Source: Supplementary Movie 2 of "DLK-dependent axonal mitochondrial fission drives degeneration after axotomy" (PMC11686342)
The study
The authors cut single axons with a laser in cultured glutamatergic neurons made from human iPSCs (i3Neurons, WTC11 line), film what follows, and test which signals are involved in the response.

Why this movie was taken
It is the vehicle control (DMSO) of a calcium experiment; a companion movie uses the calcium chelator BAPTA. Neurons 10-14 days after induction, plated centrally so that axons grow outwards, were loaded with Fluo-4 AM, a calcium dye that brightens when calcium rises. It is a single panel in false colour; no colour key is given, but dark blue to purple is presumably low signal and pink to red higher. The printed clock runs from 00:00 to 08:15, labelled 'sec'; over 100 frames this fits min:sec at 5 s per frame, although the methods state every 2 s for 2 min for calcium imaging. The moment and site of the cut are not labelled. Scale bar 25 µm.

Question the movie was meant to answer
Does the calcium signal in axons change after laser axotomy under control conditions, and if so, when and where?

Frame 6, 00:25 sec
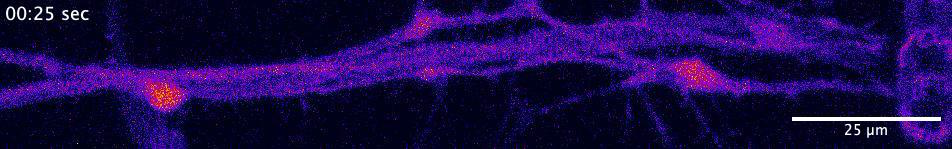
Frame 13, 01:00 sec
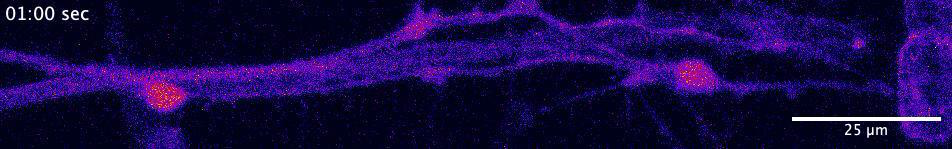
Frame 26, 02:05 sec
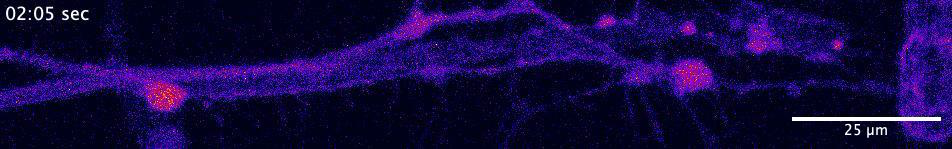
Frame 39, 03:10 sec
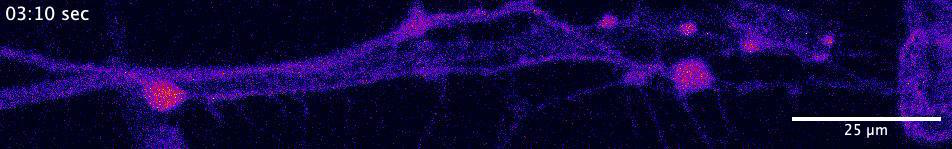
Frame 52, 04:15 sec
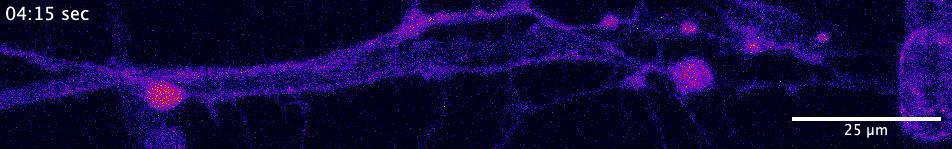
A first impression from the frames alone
Signal falls first beside the wound and stays high far away, opposite to recovery from the intact end. Frames show the lower axon near the cut dimming greatly within about one to two minutes and ending near its starting level, while the far shafts and far swelling are still clearly above baseline at frame 100. Recovery from the intact side toward the cut would predict the reverse. Inference: dye is lost or diluted at an open end, or the stump reseals and clears calcium quickly, while the far axon keeps a sustained calcium entry or has overloaded pumps. The lasting far elevation is itself unexplained, because an ordinary spike-evoked transient would clear in seconds.

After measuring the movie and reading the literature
Cut axon tip dims before the distant axon
In one film of laser-cut human axons, one thin axon beside the wound lost its raised calcium-dye signal within about a minute while axon more than 100 µm away stayed raised for eight minutes, but it cannot be told whether calcium was cleared there or the stump simply lost its dye and contents.

The decisive test cannot be run here: no film of this paper records calcium and an inert marker together in the first minutes after the cut. What follows separates the seen order of dimming from its cause.

Seen, in one lower axon of one DMSO film: all parts brighten within one 5 s frame of the cut. The thin axon within 29 µm of the wound then loses half its rise in about 40 s and ends at baseline, while a shaft more than 100 µm away takes 260 s and keeps 40%, ending about 3.5 times its starting signal. A blob off the axons, background and raw luminance exclude gain change, strong bleaching or false colour as the cause. The observation is real.

It is not a smooth gradient. Within 25 µm most tiles retain nothing, but distance explains little overall (R2 0.006). One swelling about 35 µm from the cut and one about 126 µm away each retain half of their rise, and 4 of 4 tracked bulbs nearer the wound stay bright. All 4 thinner fibres measured farther back keep 0.36-0.64 of their rise.

I favour loss of dye-bearing cytoplasm from the stump. The neighbouring upper axons retract about 10 µm and the columns they leave fall to 0.42 of the pre-cut value. In the BAPTA film 3 of 3 stump bins brighten and then fall to 0.21-0.39 of their start. The paper's inert marker falls to 0.71-0.80 beside the presumed wound by 10 min, near 1.0 far away.

Several measurements speak against this for the lower axon. It ends at, not clearly below, baseline: 3 of 6 segments are under 1, none by 3 SD. Its apparent width at the end is its width before the cut, or slightly less. The nearby swelling gains no mass. Vacated columns show movement, not leak. The marker loss is too small and too late to account for the whole fall. Real fast clearance behind a seal therefore stays possible, at about 30%.

The paper shows the field at 4 s and plots an average over 120 s from 6 cells, without ROI position or dye correction. Nearest prior work, the Aplysia study as reviewed in PMC8706492, has recovery from the intact end over 7-10 min. The opposite fluorescence order is what is left as new, but it does not overturn that work while calcium and dye content are confounded. The slow far decay is seen; its mechanism is untested.

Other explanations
1. Early resealing with real, fast calcium clearance in the thin stump and slow clearance or sustained entry far away: about 30%. For: the lower strand ends at baseline with unchanged width, as true recovery would give. Against: 4 of 4 thin fibres farther away do not clear, near and far swellings retain equally; neither excludes it for a sealed tip.
2. Retrograde calcium front, far sites peaking later: about 10% as the main cause here. For: clear in BAPTA, peak at frame 14 near x 595 and frame 61 near x 105, about 0.35 µm/s. Against: in DMSO all bins are already near maximum in the first frames after the cut.
3. Focus, drift, bleaching or colour scaling: about 5%. Blob, background and luminance are stable or agree; slow defocus of this one strand is not excluded.
4. Recovery from the intact end, hidden by dye loss at the stump: not seen, not excluded by a single-wavelength dye.

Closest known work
Nearest: PMC8706492 (opened), a review describing Ziv and Spira in Aplysia: same whole-axon rise and retrograde front; differs because recovery there, after sealing, runs over 7-10 min from the intact end toward the lesion. Original not opened. What is left as new: the opposite fluorescence order, in one human axon plus one BAPTA film, confounded by dye content.
PMC3264548 (opened): Drosophila dendrite cut; wave from the wound, cell body back to baseline in 15 s; membrane-GFP control unchanged; no distance-resolved recovery in the passages read.
PMC8973397 (opened): calcium rises at once in the cut distal axon and quickly returns to baseline; no spatial order in passages read.
PMC10050709 (opened): sealing takes seconds to minutes with gradual dye barriers, so leak is plausible.
PMC10576831 (opened): fly axotomy calcium spikes, not spatial recovery.
PMC11686342 (source, opened): near-first loss of cytosolic mApple.

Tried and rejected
Fixed boxes mixed drift and retraction, so column sums, ridges, tracked bulbs and tiles were used. A simple caliber effect was rejected by 4 of 4 thin fibres farther away. A smooth distance law was rejected (R2 0.006). Transfer into the right swelling was not supported (mass falls 70865 to 37029; left swelling 92291 to 48832). My earlier argument that the lower axon thins was withdrawn: width returns to its pre-cut value and the thinning is only relative to the bright frames 6-8. The mApple script stopped with an index error after all full bins had printed. Movie 10 decoded at 99 x 49 px and was not used.

